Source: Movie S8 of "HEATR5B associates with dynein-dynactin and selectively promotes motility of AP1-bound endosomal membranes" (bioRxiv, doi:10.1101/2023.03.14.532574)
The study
The authors look for proteins that work with the microtubule motor dynein and study the movement of membranes carrying the clathrin adaptor AP1, in human cells and Drosophila embryos.

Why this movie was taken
It is part of the test of dynein's role in AP1 movement. Living wild-type syncytial blastoderm embryos were preinjected with a function-blocking antibody to Dynein intermediate chain (Dic) or a control anti-GFP antibody. About 2 min later, AP1γ antibody bound to an Alexa555 secondary antibody was injected at the junction of yolk and basal cytoplasm. The grey signal is this AP1γ conjugate. Two panels; by caption order, left is probably anti-GFP and right anti-Dic. Apical is up; microtubule minus ends lie apically, above the nuclei. Spinning disk, nominally 1 frame/s; the movie covers 402 s. Scale not given.

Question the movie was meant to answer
How do AP1γ-labelled particles behave in embryos given each antibody?

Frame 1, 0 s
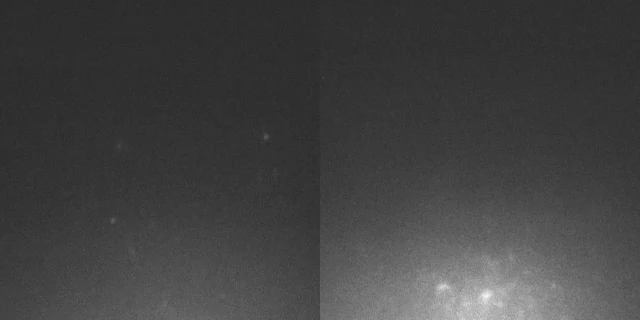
The syncytial blastoderm embryo is one large cell in which many nuclei share a peripheral cytoplasm above the yolk. Its microtubules run from minus ends apical to the nuclei down toward the yolk, so dynein, a minus-end-directed motor, should carry cargo apically and plus-end-directed kinesins should carry it basally. AP1 is a clathrin adaptor that in other cells sorts cargo at the trans-Golgi network and recycling endosomes. The injected AP1γ antibody conjugate should mark membranes carrying AP1, while unbound conjugate should spread as a diffuse haze. Blocking Dic, the dynein subunit that helps link the motor to dynactin, tests whether dynein drives these particles apically.

At this first time point most conjugate is still basal, near the injection site. In the presumed anti-GFP embryo, a few discrete particles already lie well apical to a weak basal haze, possibly having been transported before filming began. In the presumed anti-Dic embryo, a brighter haze surrounds several clumps near the yolk, and the apical cytoplasm has no clear particles. That fits impaired dynein transport, but injected dose, depth or time since injection could also differ. The clumps could be AP1 membranes or antibody aggregates, and one frame shows no motion.

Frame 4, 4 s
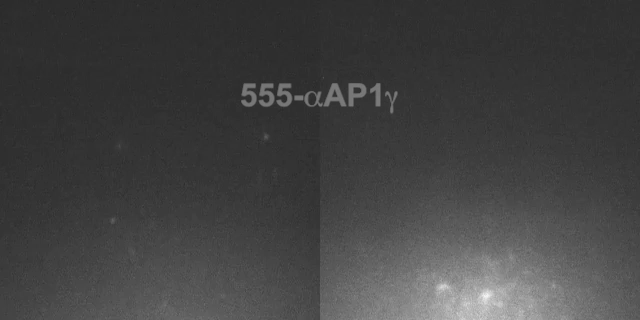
The AP1γ-labelled particles show no change in either embryo over this interval, and their stillness says nothing about transport. Every particle, the basal haze and even the fine background grain stay the same while a title fades in, so this is almost certainly one image held still. In a living embryo at one frame per second, small particles would at least jitter, and dynein or kinesin cargoes elsewhere often travel around a micrometre per second. The particles in the presumed anti-GFP embryo therefore cannot be called stalled, nor the clumps in the presumed anti-Dic embryo immobilised by dynein block.

The title, 555-αAP1γ, confirms that the signal is the Alexa555-labelled AP1γ antibody conjugate, but does not say which embryo received which blocking antibody. Because the hold takes up movie time, elapsed biological time is probably shorter than the frame-derived times suggest.

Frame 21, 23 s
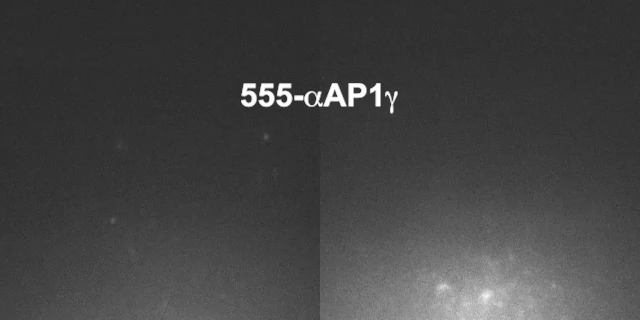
The AP1γ-labelled particles still show no biological change in either embryo: the held opening image continues through this interval while the title reaches full strength. The apical particles in the presumed anti-GFP embryo, the basal clumps in the presumed anti-Dic embryo and the haze around them keep the same positions and shapes. The haze is informative here, because unbound conjugate in living cytoplasm should spread at least slightly over some 20 s, and even cargo without a working motor would be jostled by the cytoplasm. Complete stillness in both embryos therefore supports a frozen image rather than a dynein block, which should affect only one of them.

The comparison thus remains the starting distribution, with particles already apical in one embryo and conjugate concentrated near the yolk in the other. Whether dynein produced that difference can only be judged once real motion begins.

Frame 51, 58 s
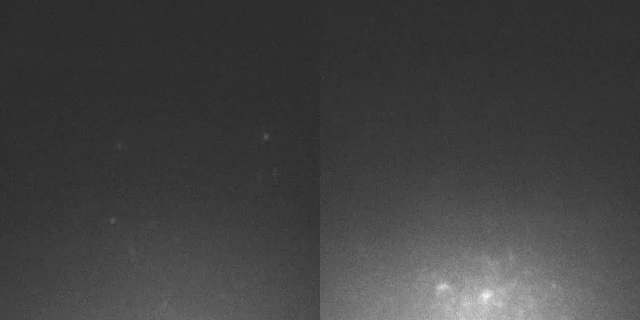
The AP1γ-labelled particles have still not moved in either embryo, because the same opening image is held while the title fades away. The isolated apical particles in the presumed anti-GFP embryo, the clumps near the yolk in the presumed anti-Dic embryo and the diffuse conjugate around them all keep their positions and shapes, so this interval says nothing about dynein or kinesin activity.

This distribution was probably recorded near the start of filming, about two minutes or more after the blocking antibody went in. If dynein carries AP1 membranes, particles in the control embryo should make directed runs from the basal cytoplasm toward the apical minus ends, and these should be fewer or shorter after Dic block. Remaining jitter or basal runs would then show that those particles are not simply stuck aggregates.

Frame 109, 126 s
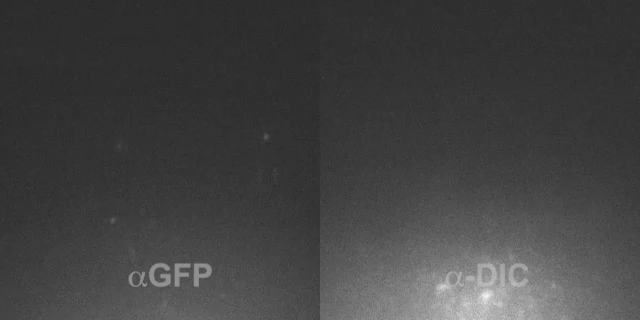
The AP1γ-labelled particles still show no biological change, because the same opening image is held while labels naming the blocking antibodies come and go. The labels do settle which embryo is which. The embryo with discrete particles well apical to a weak basal haze received anti-GFP, so its dynein should be working normally. The embryo with conjugate concentrated around clumps near the yolk received anti-Dic, so its dynein is the one targeted.

The starting distribution therefore matches the direction expected if dynein carries AP1 membranes toward apical minus ends and the Dic antibody hinders it. It remains weak evidence: there is one embryo per condition, and the much brighter basal haze after anti-Dic could reflect a larger or shallower injection. Directed apical runs, or their loss, are still to be seen.

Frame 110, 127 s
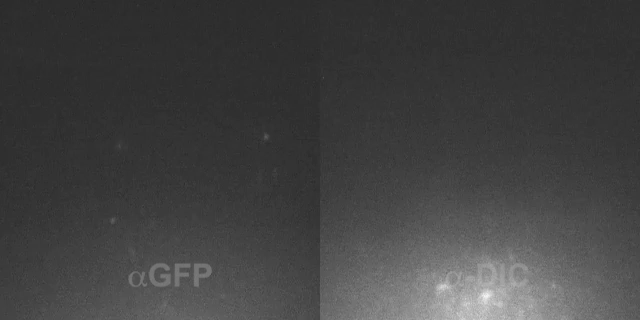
The AP1γ-labelled particles do not change in either embryo over this second. In the anti-GFP embryo the apical particles keep their places and shapes, as do the clumps near the yolk in the anti-Dic embryo, while only the antibody labels fade over the same held image. One second would in any case be a short test: a dynein cargo moving at about a micrometre per second, as seen in other systems, would shift only slightly, and many cargoes pause between runs. The stillness therefore says nothing about whether dynein is engaged on these membranes or blocked.

The biological clock is probably still at the start of recording, so the frame-derived 127 s should not be counted as time in which the anti-Dic embryo failed to move its conjugate apically.

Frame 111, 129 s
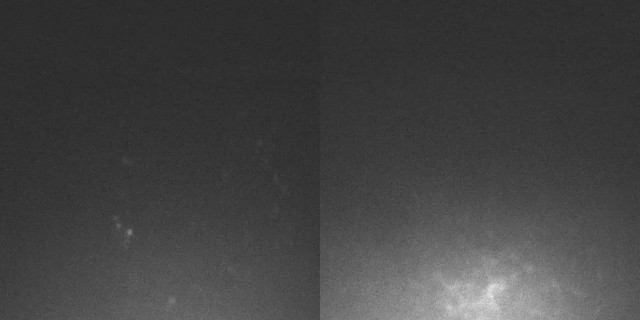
The AP1γ-labelled particles are now differently arranged in both embryos, so live recording has begun and the earlier stillness came from the held image. In the anti-GFP embryo, a small group of particles sits midway between yolk and apical surface where one stood before, the brightest apical particle is gone or much dimmer, and faint particles lie in a loose slanting row, perhaps along a shared microtubule path. The arrangement has changed too completely for a single frame step, so some time was probably skipped after the held image. Identities cannot be matched across that gap, and no speed, direction or motor can be read from it.

In the anti-Dic embryo, the compact clumps have given way to an irregular, branching patch that remains near the yolk, with no clear particles apically. Over the unknown gap, diffusion, cytoplasmic flow, remaining motors or a change of focus could have reshaped the conjugate. The lack of apical particles still fits impaired dynein transport.

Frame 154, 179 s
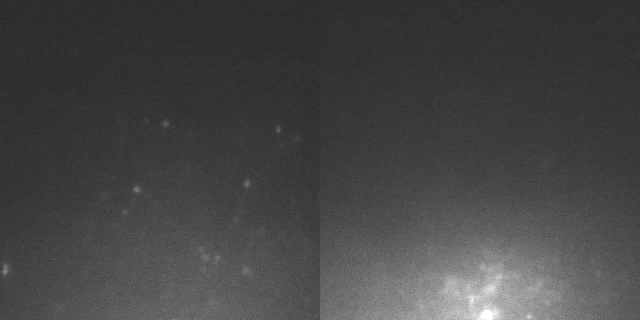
In the anti-GFP embryo, AP1γ-labelled particles now run apically, the direction expected of dynein, but they also stop and slip back. The brightest particle creeps apically until about 140 s, stays put to about 150 s, runs apically until about 167 s, then slips basally by about a quarter of what it had gained. A second particle makes the clearest run, covering about a sixth of the imaged depth between 155 and 167 s before halting. Others settle nearer the apical side and stay almost in place from about 154 s, while new ones appear close to the basal haze. Fast straight runs fit motors better than diffusion; the stops probably reflect detachment, opposing kinesin or track changes.

In the anti-Dic embryo, nearly all conjugate stays beside the yolk, where the branching patch shifts locally and a compact bright body comes into view from the basal edge. One faint particle is an exception: it leaves the haze at about 167 s and runs apically about as fast as the control particles, still moving at 179 s. Some dynein probably remains active, so the contrast is in how often membranes run, with haze perhaps hiding other faint ones.

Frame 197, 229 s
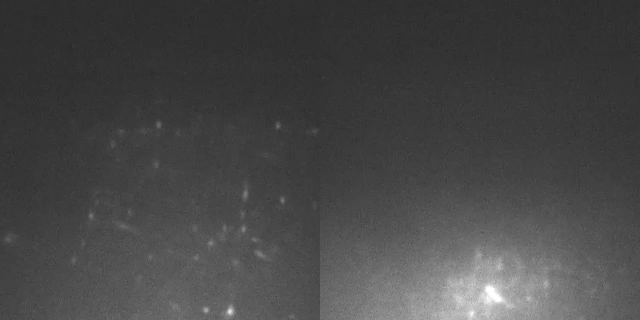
In the anti-GFP embryo, AP1γ-labelled membranes are spreading into the cytoplasm in growing numbers, from about ten clear particles to nearly thirty, with fresh bright ones appearing near the basal edge by 229 s. From 195 s, particles string out one behind another in an apical-basal column, as expected if successive cargoes share a microtubule track or bundle. Its lead particle hovers and slips slightly basally. A follower runs apically between about 190 and 201 s, then slides nearly all the way back by 215 s, so dynein runs are opposed, probably by kinesin. Another particle climbs to a common apical level by about 204 s. Arrivals collect there rather than continuing, perhaps where tracks or motor activity change near the nuclei, which are unlabelled.

In the anti-Dic embryo, the one faint particle that ran apically stops at about 187 s, turns, and returns almost to the haze by 207 s, so even this membrane does not stay apical. The rest of the conjugate does not disperse. The bright body lengthens and creeps apically, but a small neighbour rises with it by a similar amount, suggesting bulk drift more than individual motor runs.

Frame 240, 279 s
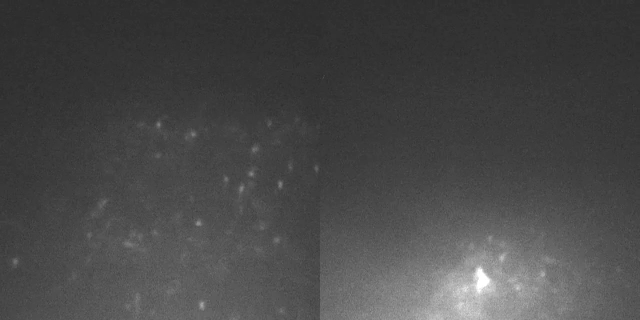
In the anti-GFP embryo, the AP1γ-labelled membranes resume apical travel, while others move the opposite way. The column's lead particle holds still until about 237 s, advances by 245 s, pauses, advances again to about 265 s, then stops just basal to the level where earlier arrivals collect. Its earlier hovering was thus a pause, not loss of motor activity. Two more particles climb nearby paths from about 255 s, and another runs straight to the collecting level between 265 and 279 s, as expected if dynein moves successive cargoes along neighbouring microtubules. Several particles stay at that level, but one leaves it and slips steadily basally from about 237 to 273 s. Long basal excursions are now about as common as apical ones, so cargoes are held there by a balance of motors or by loose tethering, not permanently.

In the anti-Dic embryo, the bright body becomes more compact and creeps apically, slowing after about 245 s; a small neighbour rises and slows with it, which strengthens the case for drift. Small puncta become distinct at the patch's apical edge, but none runs far apically, and the faint particle that had run earlier drifts farther back toward the haze.

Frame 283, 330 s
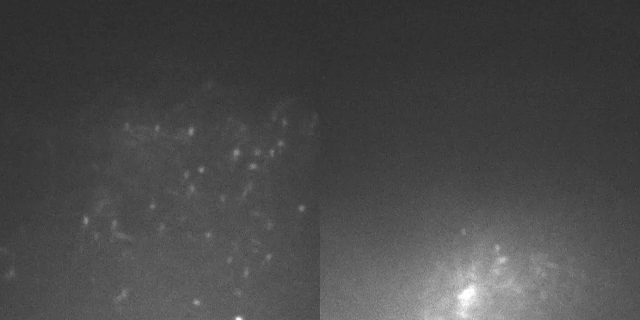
In the anti-GFP embryo, AP1γ-labelled membranes shuttle in both directions, and more of them now crowd the apical half. One particle beside the earlier column climbs until about 305 s, hovers at the level where others collect, then slips basally from about 312 s. Its neighbour holds still until about 319 s and then climbs past its own resting place to nearly that level by 327 s. Their different timing argues for motors acting on individual membranes rather than cytoplasmic flow. Farther from the column, one particle leaves the collecting level at about 307 s and another follows it basally from about 310 s; both turn around 322 s and return apically within a few seconds, while a third stays at the level throughout. The shared turn could mean that the two ride the same track, or that the track itself moves.

In the anti-Dic embryo, the conjugate remains near the yolk. The bright body slips basally and sideways and dims, perhaps by loosening or leaving focus, while a nearby punctum holds its level, so uniform bulk drift no longer explains its motion. One faint punctum probably shifts apically between 287 and 296 s, then advances no farther and drifts sideways. Residual dynein, diffusion or focal entry could explain it.

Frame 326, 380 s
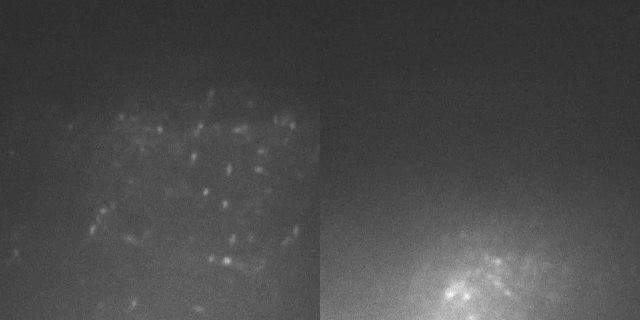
In the anti-GFP embryo, an AP1γ-labelled membrane makes one of the clearest apical runs so far. A bright particle sits at the basal edge of the imaged area until about 355 s; probably the same one leaves by 363 s, climbs steadily and slows by 380 s. Waiting and then starting fits recruitment or activation of dynein better than diffusion, although part of its movement may lie outside the field. Another climbs to the collecting level by about 355 s and stops. A few faint puncta apical to that level suggest it is not a strict barrier.

Traffic is also bidirectional: two particles side by side at 366 s part company, one edging apically while the other slips basally about twice as far by 380 s, and others leave the collecting level basally. Flow would carry neighbours together, so kinesin or loss of dynein engagement is likelier.

In the anti-Dic embryo, the bright body shifts sideways and resolves into separate puncta, arguing against one rigid aggregate. The most apical punctum holds its level and fades, and no particle runs far apically here. Membranes can thus rearrange locally, consistent with impaired dynein transport, though haze may hide faint runs.

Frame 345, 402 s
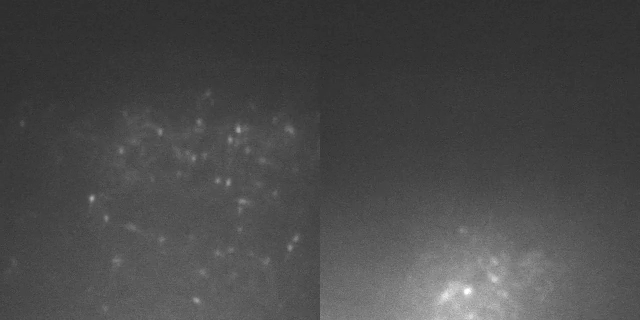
In the anti-GFP embryo, AP1γ-labelled membranes keep switching between running, pausing and reversing, while many remain at the common apical level. Two particles on nearly one line both advance between 380 and 383 s; the leader continues to the collecting level by 387 s, while its follower stays halfway to the end. The bright particle from the basal edge probably advances by 383 s, pauses until about 393 s, then climbs again. A nearby particle slips basally until about 390 s, then probably runs back apically faster than it came. In the former column, the lower of two particles closes on the upper one, which drifts sideways and slips slightly basally; each keeps its own pace, so flow alone does not explain them. Intermittent dynein opposed by kinesin fits better.

In the anti-Dic embryo, the conjugate stays near the yolk as clumps sharpen and rearrange. The most apical punctum, visible again, holds its level, so its earlier fading was probably focus. Apical runs are thus frequent with control antibody and rare after anti-Dic, where a single faint particle ran up and came back at 167-207 s. This supports dynein as their motor, with some activity perhaps escaping the block, though this is one embryo per condition.

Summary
The syncytial blastoderm embryo orients its microtubules with minus ends apical, so dynein should carry AP1 membranes from the yolk toward the surface while kinesins oppose it. The opening image is held until about 127 s, so only 129-402 s shows living behaviour. If the stated 402 s covers only these 235 live images, as the captioned time does in the similar two-panel companion movie, true intervals are about one and a half times longer than the labels.

In the anti-GFP embryo, clear AP1γ-labelled particles rise from about ten (179 s) to nearly thirty (229 s). They run apically, pause, and slip or run back basally. A column forms from 195 s, probably along a shared microtubule bundle. From about 229 s long basal excursions are about as common as apical ones, yet particles around a common apical level increase from about one per frame at the start to about sixteen at the end.

In the anti-Dic embryo, nearly all conjugate stays beside the yolk. A branching patch (129 s) is joined by a bright body that enters from the basal edge, becomes compact (279 s), then resolves into puncta (380-402 s). One faint particle escapes: it runs apically from about 167 s, turns at 187 s and is back near the haze by 207 s.

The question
With control antibody, AP1γ-labelled particles disperse from the yolk, move in both directions with pauses, and accumulate apically. With anti-Dic, almost all remain clustered near the yolk; apical runs become rare rather than absent.

The movie shows this contrast clearly: compare 129, 279 and 402 s, with control runs at 155-167, 263-279 and 355-402 s, and the anti-Dic exception at 167-207 s. The labels at 126 s identify the embryos. It answers only partly whether dynein loss is the cause. There is one embryo per condition, the anti-Dic embryo has a brighter basal haze that could hide faint runs, and injection dose or depth may differ. The held frames contribute only a starting distribution, probably separated from the live images by a gap.

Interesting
1. AP1γ-labelled membranes collect at a common apical level in the anti-GFP embryo, with few beyond it, and in a second, more basal band from about 220 s. The apical level is not a dead end, since particles leave it (237-273 and 307-322 s). Nuclei, track boundaries, tethering or balanced motors could set these levels. I am fairly sure of the accumulation, unsure of its cause. Imaging labelled nuclei, microtubules and Golgi with AP1γ would test it.

2. Neighbouring particles pause and reverse independently (312-327 and 366-380 s), so opposing motors probably act on individual membranes. Lipid droplets in these embryos also move both ways [PMC2582182], and purified dynein complexes and kinesin-3 on vesicles are enough for runs, pauses and reversals [PMC10662051]. I am fairly confident of the reversals, unsure of the basal motor. Fast volumetric tracking, with individual kinesins inhibited, should show whether basal trips become rarer.

3. One anti-Dic particle runs apically about as fast as control ones, then returns (167-207 s). The antibody may have missed that membrane's dynein, or block it incompletely. The run is clear though faint; its motor is a guess. Graded antibody doses should make such runs rarer if dynein drives them.

